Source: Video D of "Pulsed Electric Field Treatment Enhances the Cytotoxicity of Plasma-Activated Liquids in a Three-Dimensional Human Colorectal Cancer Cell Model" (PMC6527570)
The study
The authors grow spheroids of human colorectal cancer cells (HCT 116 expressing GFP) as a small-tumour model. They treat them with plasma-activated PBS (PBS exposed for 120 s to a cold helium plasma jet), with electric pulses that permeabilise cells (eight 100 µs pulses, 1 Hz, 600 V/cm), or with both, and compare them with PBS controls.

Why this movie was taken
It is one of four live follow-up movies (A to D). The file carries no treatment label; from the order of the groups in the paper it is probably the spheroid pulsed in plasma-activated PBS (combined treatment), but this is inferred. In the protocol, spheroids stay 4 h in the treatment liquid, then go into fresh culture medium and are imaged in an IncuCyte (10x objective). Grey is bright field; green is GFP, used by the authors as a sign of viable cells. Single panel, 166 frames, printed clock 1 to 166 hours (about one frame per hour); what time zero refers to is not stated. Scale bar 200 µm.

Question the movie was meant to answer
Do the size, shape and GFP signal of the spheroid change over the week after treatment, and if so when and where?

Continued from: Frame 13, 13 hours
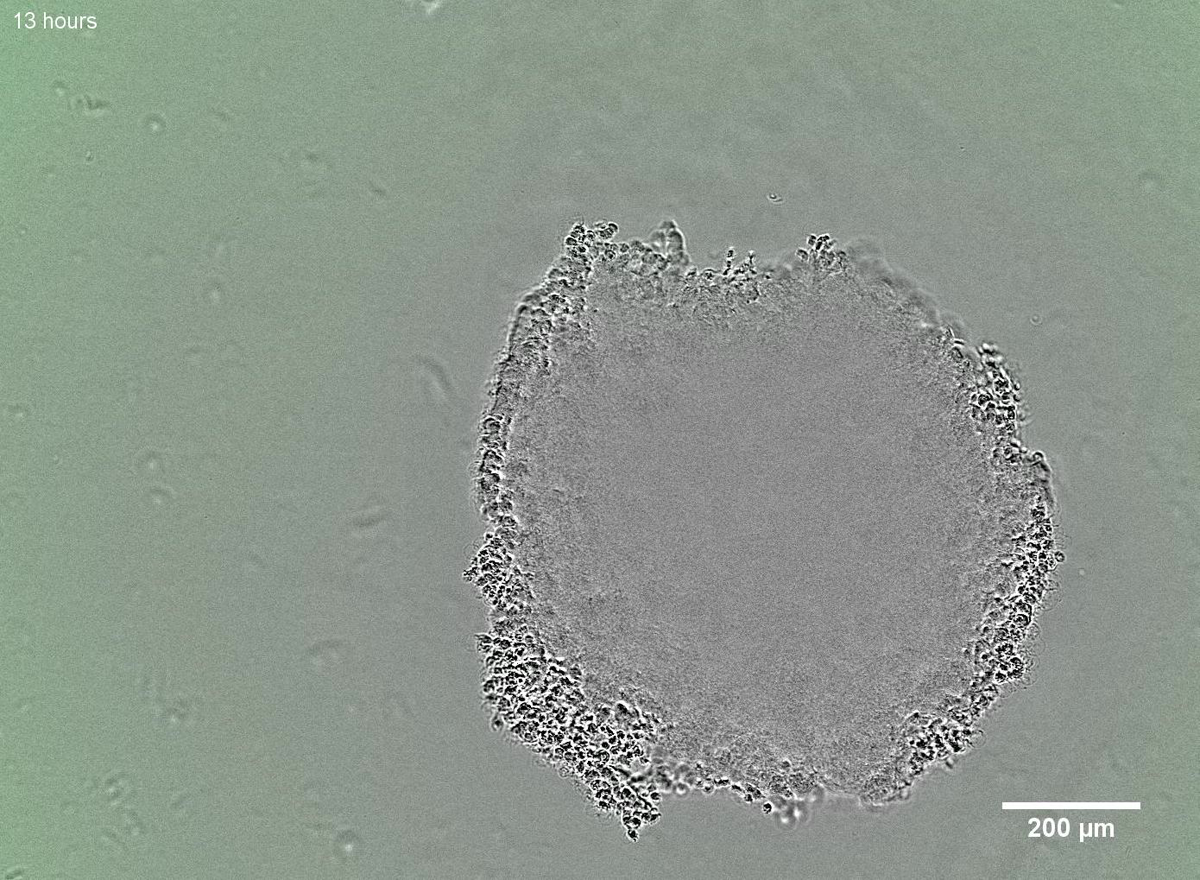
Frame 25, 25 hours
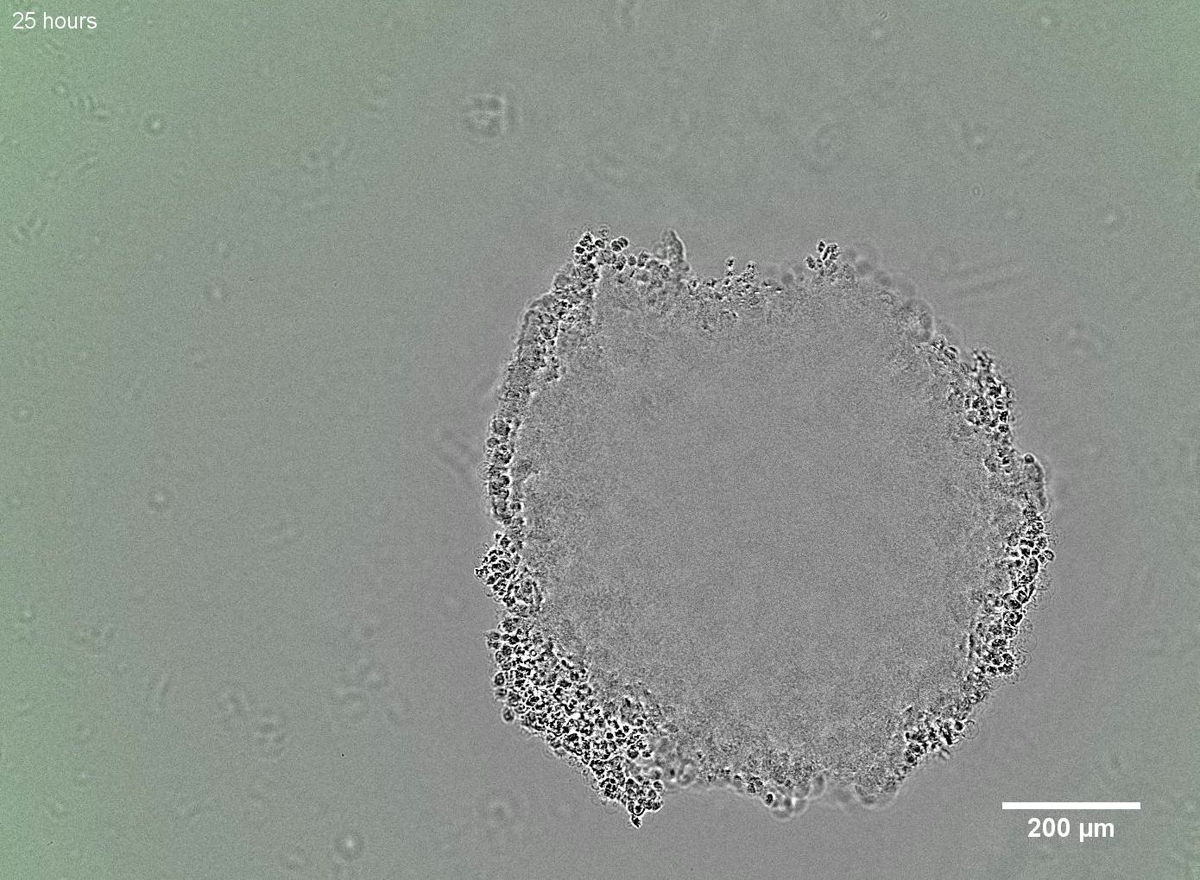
The spheroid remains an apparently dead remnant: no cell or patch regains GFP over these 12 hours, and none of the rim cells spread, divide visibly or crawl out. Its clumps keep their arrangement down to small protrusions, which continues to argue against active motility. The interval is shorter than an HCT 116 doubling time, so it cannot exclude a few dormant or dim survivors.

The mass has drawn in very slightly, by about 2-3% in width and height, with landmarks on opposite margins moving inward. This is too slow and uniform to suggest living cells pulling the ball back together. More probably, dead cells are losing volume as their contents leak out or are digested by their own enzymes, and the passive scaffold settles with them; a small focus change could contribute. The rounded bodies in the largest rim clump look more separate, perhaps from shrinkage or sharper focus, yet the clump does not disperse.

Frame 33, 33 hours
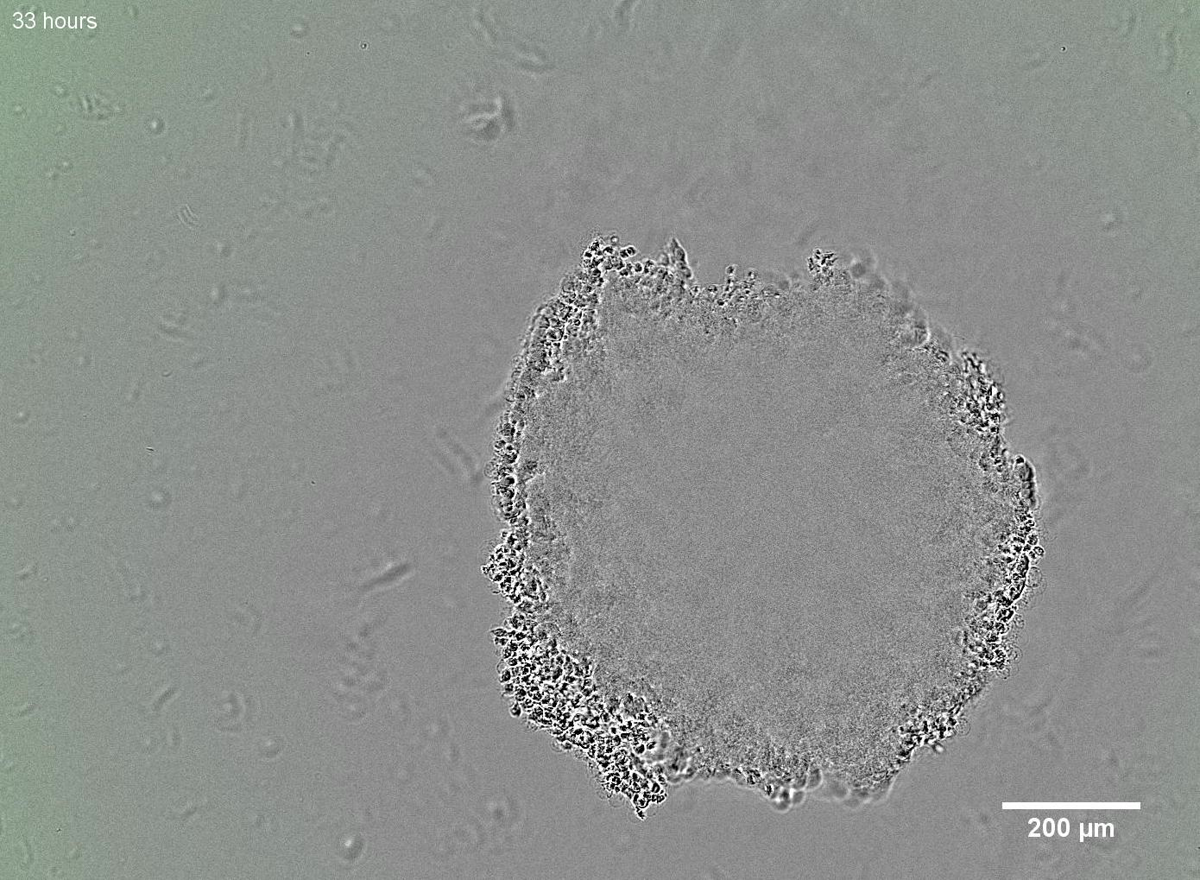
The remnant keeps settling inward without any sign of recovery. It loses about another 3% in width and height, to roughly 0.81 by 0.85 mm, while deposits on the well around it stay put, so this is real shrinkage rather than a change of scale. Rim clumps on opposite sides move inward together and keep their arrangement, which fits a passive scaffold collapsing as dead cells lose contents to leakage and self-digestion. Weak contraction by surviving cells cannot be excluded, but nothing else supports it: no patch regains GFP and no cell spreads or crawls out.

The rounded bodies in the largest rim clump look less distinct again. The separation I noted at 25 h was therefore probably a focus effect, although tighter packing of shrunken cells could contribute now.

An elongated body without distinct GFP approaches the spheroid, covering about 0.5 mm in seven hours. That is faster than I would expect HCT 116 cells to crawl, so it is probably debris carried by slow currents.

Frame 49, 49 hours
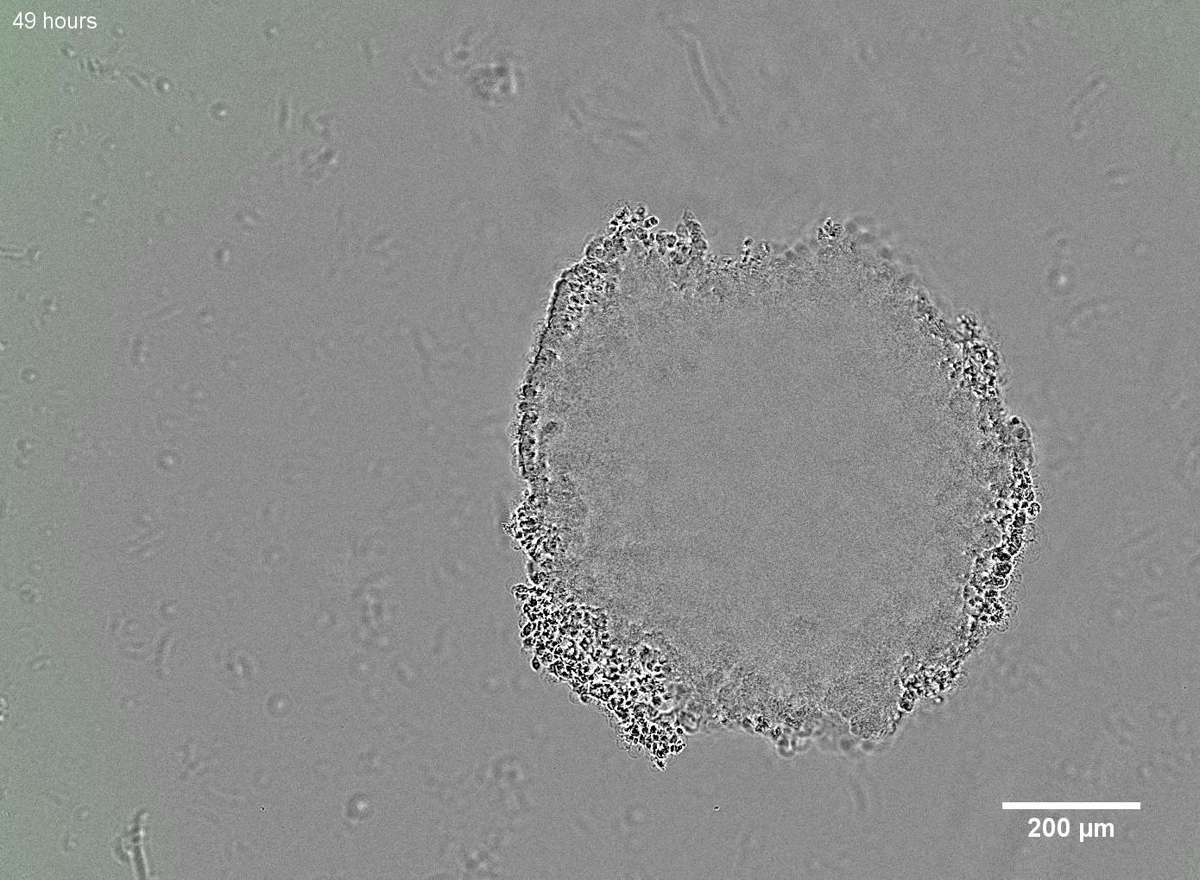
The remnant is still shrinking slowly and shows no sign of recovery. It loses another 3-4% in width and height over 16 h, to about 0.78 by 0.82 mm, at roughly the same slow pace or slightly slower than before. Opposite margins draw inward relative to deposits on the well, while the rim clumps keep their order. A dead cell mass losing contents and settling onto its own matrix would probably do this. A weak pull from a few living cells would look similar, so shrinkage alone cannot decide.

No cell or patch regains GFP, and no sheet or single cell leaves the rim. The interval approaches an HCT 116 doubling time, so the lack of outgrowth weighs a little more against many survivors, though slow regrowth from a few could take days. One flank looks smoother and more sharply bordered, but it alternates with a beaded edge over the last hours, so focus probably explains this rather than cells resealing a surface.

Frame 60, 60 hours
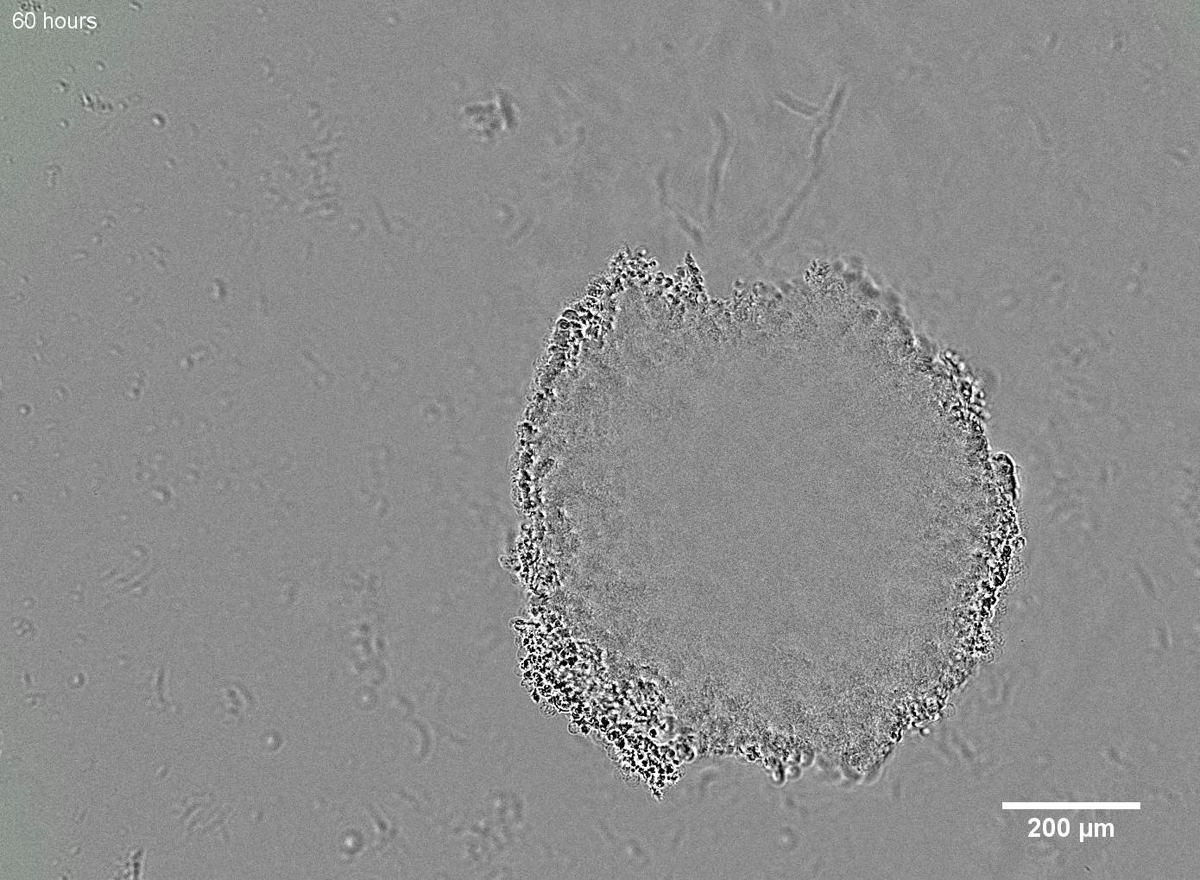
The remnant keeps contracting passively, with no sign of revival. It loses about another 2% in width and height, to roughly 0.75 by 0.80 mm, or between 1 and 2 µm per hour, somewhat slower than before. The field as a whole shifted early in this interval, but measured against well deposits, opposite margins still draw inward. Dead cells losing contents and settling into their own matrix remain the likeliest cause. A weak pull from hidden survivors would again look alike.

No part of the spheroid regains GFP, and no cell visibly divides or crawls out. The rim clumps keep their order, but the rounded cells along the flank opposite the largest clump now blend into a narrower band, from tighter packing or focus. The previously smooth flank is beaded again and stays so, supporting focus over membrane resealing.

Strands without distinct GFP drift toward the spheroid from outside. They do not arise from its rim, so they are probably fibres carried by currents rather than outgrowing cells.

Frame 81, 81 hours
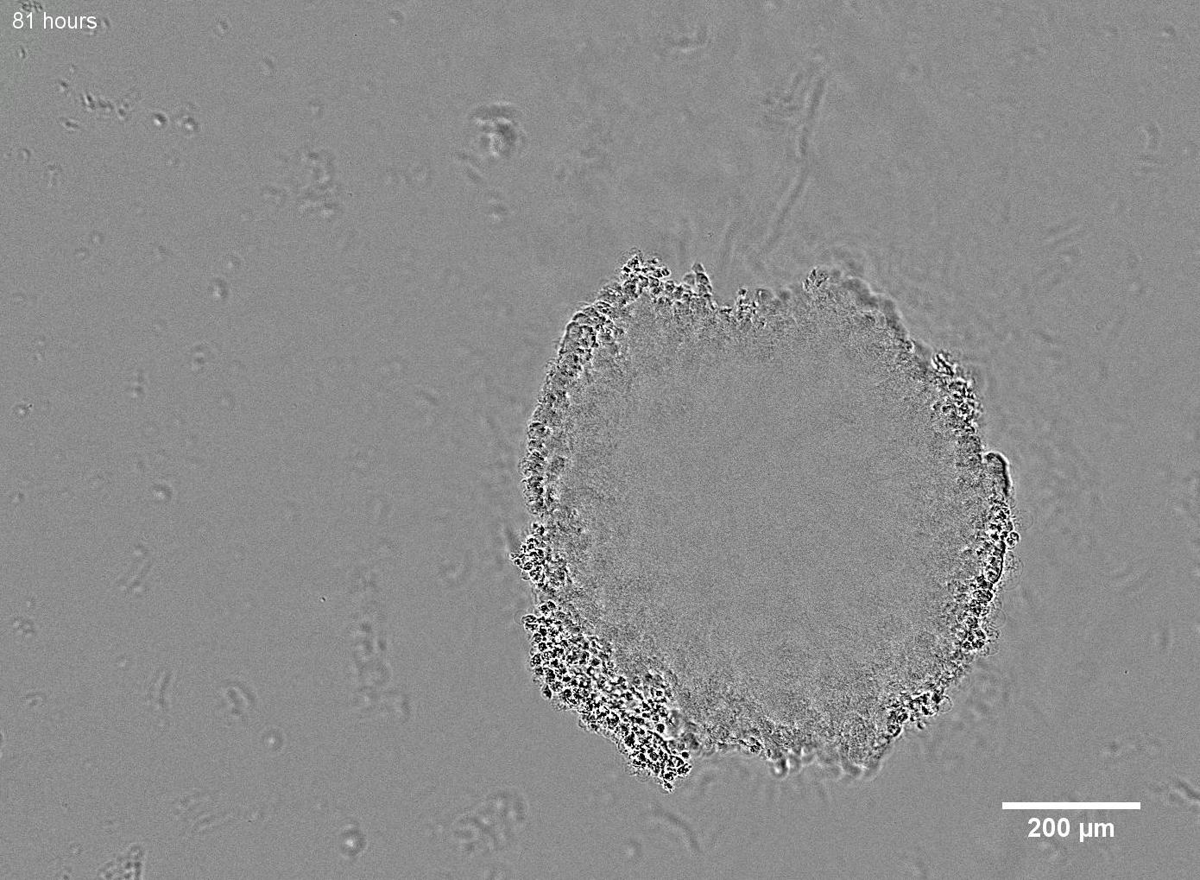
The remnant is still settling inward passively, but more slowly. Over 21 h it loses about 3% in width and 2% in height, to roughly 0.73 by 0.78 mm: about 1 µm per hour, against roughly 2.5 µm per hour before 33 h. Opposite margins move in relative to deposits on the well, and the rim clumps keep their order. Such gradual slowing would fit dead cells running short of material to leak or digest while their matrix and debris resist further packing. A weak pull by survivors is still possible, though nothing else points to it.

No part regains GFP and no cells spread from the rim. About 70 h have passed since the GFP was lost, roughly three HCT 116 doublings, so any sizeable surviving fraction should probably have shown by now; a few dormant or slowly recovering cells could remain hidden.

Two of the outside strands have vanished and another has faded without leaving cells behind, which supports loose fibres over outgrowth.

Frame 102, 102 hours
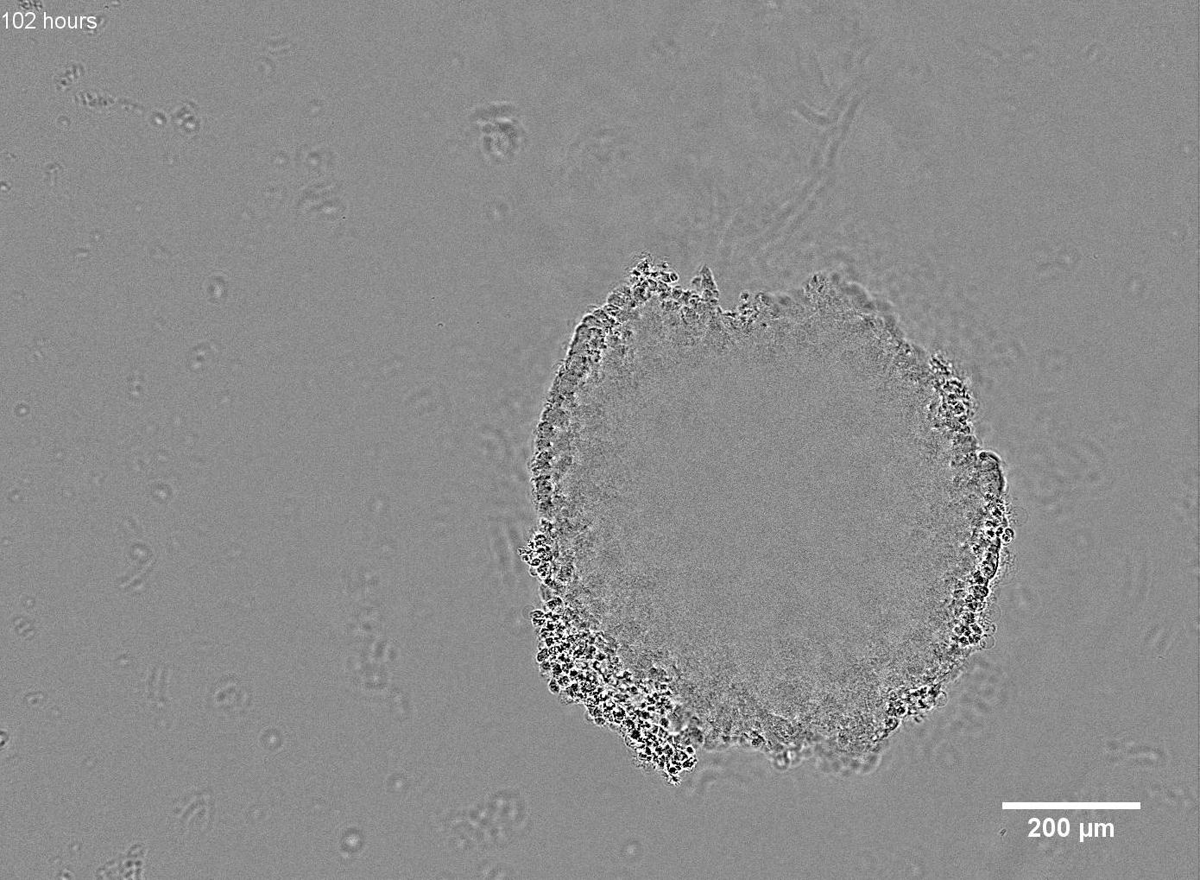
The remnant is still settling, at a similar or slightly slower pace, with no sign of recovery. It loses about 2% more in width and height over 21 h, to roughly 0.71 by 0.77 mm. Opposite margins still creep inward while nearby deposits on the well hold their places, so the shrinkage is probably real. Leakage and self-digestion of dead cells appear to be winding down, perhaps leaving a matrix and debris scaffold that resists further collapse.

No patch regains GFP, and the rounded, granular cells of the rim clumps keep their order without spreading, visibly dividing or crawling out. About 93 h, or roughly four HCT 116 doublings, have now passed since GFP was lost. Even a small population that had resumed cycling promptly should probably be showing as GFP-bright, growing patches, so any survivors are likely very few, arrested or late to recover. The flank beside the largest clump looks narrower and smoother again, but such switching has followed focus before.

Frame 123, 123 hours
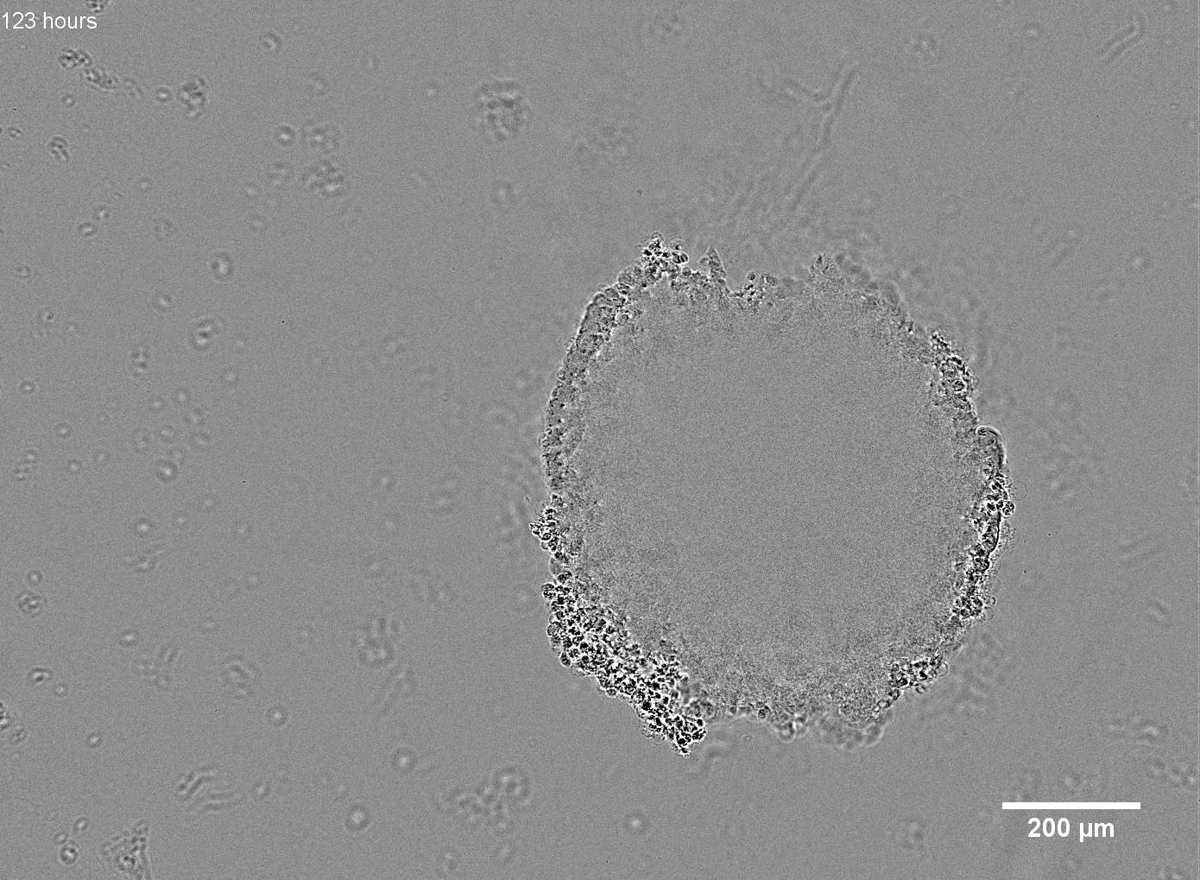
The remnant is still settling very slowly and shows no sign of regrowth. It loses about 2% more in width and height, to roughly 0.70 by 0.75 mm. Late in the interval, between 120 and 121 h, the spheroid and well deposits shift together, so the stage or plate moved, but the margins have still drawn in slightly relative to those deposits. Continued leakage and digestion of dead cells within a resistant matrix probably explain this; a weak pull by survivors is not excluded.

No patch regains GFP, and rounded rim cells neither spread nor visibly divide. About 114 h, or five HCT 116 doublings, have passed since GFP was lost, strengthening the case that any survivors are very few, arrested or GFP-negative.

Small round bodies across the well look more numerous in some frames, but the same bodies can be found in the same arrangement throughout the interval. They sharpen and fade with focus from hour to hour, so they are settled debris rather than newly shed or colonising cells.

